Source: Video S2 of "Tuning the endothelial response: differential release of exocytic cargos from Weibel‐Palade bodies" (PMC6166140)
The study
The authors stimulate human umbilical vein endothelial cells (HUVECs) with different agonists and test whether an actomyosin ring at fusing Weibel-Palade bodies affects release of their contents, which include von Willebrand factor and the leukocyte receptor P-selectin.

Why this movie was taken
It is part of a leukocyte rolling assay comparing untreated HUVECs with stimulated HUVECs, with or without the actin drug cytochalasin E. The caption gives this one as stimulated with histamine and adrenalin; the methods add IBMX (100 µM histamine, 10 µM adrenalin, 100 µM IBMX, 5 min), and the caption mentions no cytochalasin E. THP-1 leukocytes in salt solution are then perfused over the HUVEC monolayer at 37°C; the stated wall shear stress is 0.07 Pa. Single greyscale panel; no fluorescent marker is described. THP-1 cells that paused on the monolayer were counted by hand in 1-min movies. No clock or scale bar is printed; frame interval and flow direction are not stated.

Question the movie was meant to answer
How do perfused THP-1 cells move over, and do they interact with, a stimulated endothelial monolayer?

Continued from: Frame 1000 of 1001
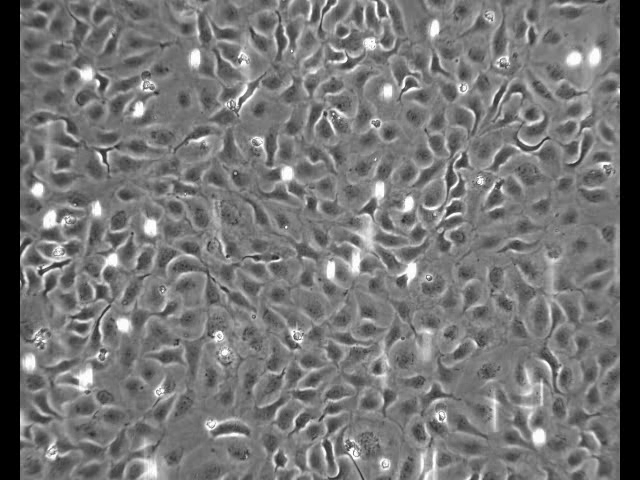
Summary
The HUVECs were stimulated to fuse Weibel-Palade bodies with their surface. From other work, this exposes P-selectin, whose quick, short-lived bonds with PSGL-1 can slow leukocytes under flow; neither molecule is visible here. From frame 1 to 1000, THP-1 cells stream over an intact monolayer, all in one direction. Cells move at very different but mostly constant speeds, with the slowest sharing a pace near one diameter per distinct image. This suits transport at different heights in the shear gradient, although weak bonds could contribute. A few cells slow briefly. Some do so at attached remnants (frames 21–23, 285–287, 359–363), with one held for about 14 frames (565–579). Others do so on open HUVECs (669–679, 853–863, and most clearly 957–971), and where the release is in view they are carried on. Crowding at frames 577–616 and around 785 comes and clears, so it reflects uneven delivery rather than adhesion building up. One bright cell or remnant stays fixed from frame 1, so it attached before the movie. The HUVECs show no visible retraction.

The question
The movie answers this partly. Most THP-1 cells cross at their own steady pace, overtaking one another, and none is newly arrested. Interaction is brief and uncommon: of 256 slow cells followed for at least seven distinct images, 16 dropped below about 60% of their own pace, several of them at remnants. The slowing over bare HUVECs looks like short rolling, and P-selectin is a reasonable candidate: in a similar THP-1 assay at the same shear stress, the extra adhesion to histamine-stimulated, GRK2-depleted HUVECs was blocked by a P-selectin antibody (PMC4238739). This movie alone does not show it. The two movies labelled untreated also contain brief slowing, by the same measure in 17 of 212 and 35 of 352 slow cells, so these single fields do not show that stimulation increases it. Tracking errors and differing remnants affect all three counts, and pauses shorter than a step are missed.

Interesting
First, the slow THP-1 cells share a pace across separate areas, and the slowest cells of the untreated movies move at nearly the same pace per image. If the movie lasts one minute and cells are about 15 µm wide, it is roughly 130 µm/s. That favours a floor set by near-wall flow, or by drag common to both conditions, over tethering to newly delivered P-selectin; confidence is moderate, because frame intervals are assumed equal. Fast imaging with and without P-selectin-blocking antibody would test it.

Second, the small body near the upper left stays still until about frame 250, creeps progressively faster, and breaks free at frames 945–959, accelerating over several images. Its contacts may fail one after another under shear, or passing cells may loosen it. The motion is certain, its cause is not. Viability dyes, von Willebrand factor staining and changed shear would help.

Third, attached remnants act repeatedly as obstacles or sticky sites: one remnant slowed three cells at different times, and another held a cell for about 14 frames, though many cells pass freely. The effect is fairly certain, the mechanism is not. Inert beads as controls, tracked over remnants and clean HUVECs, would separate collision from adhesion.

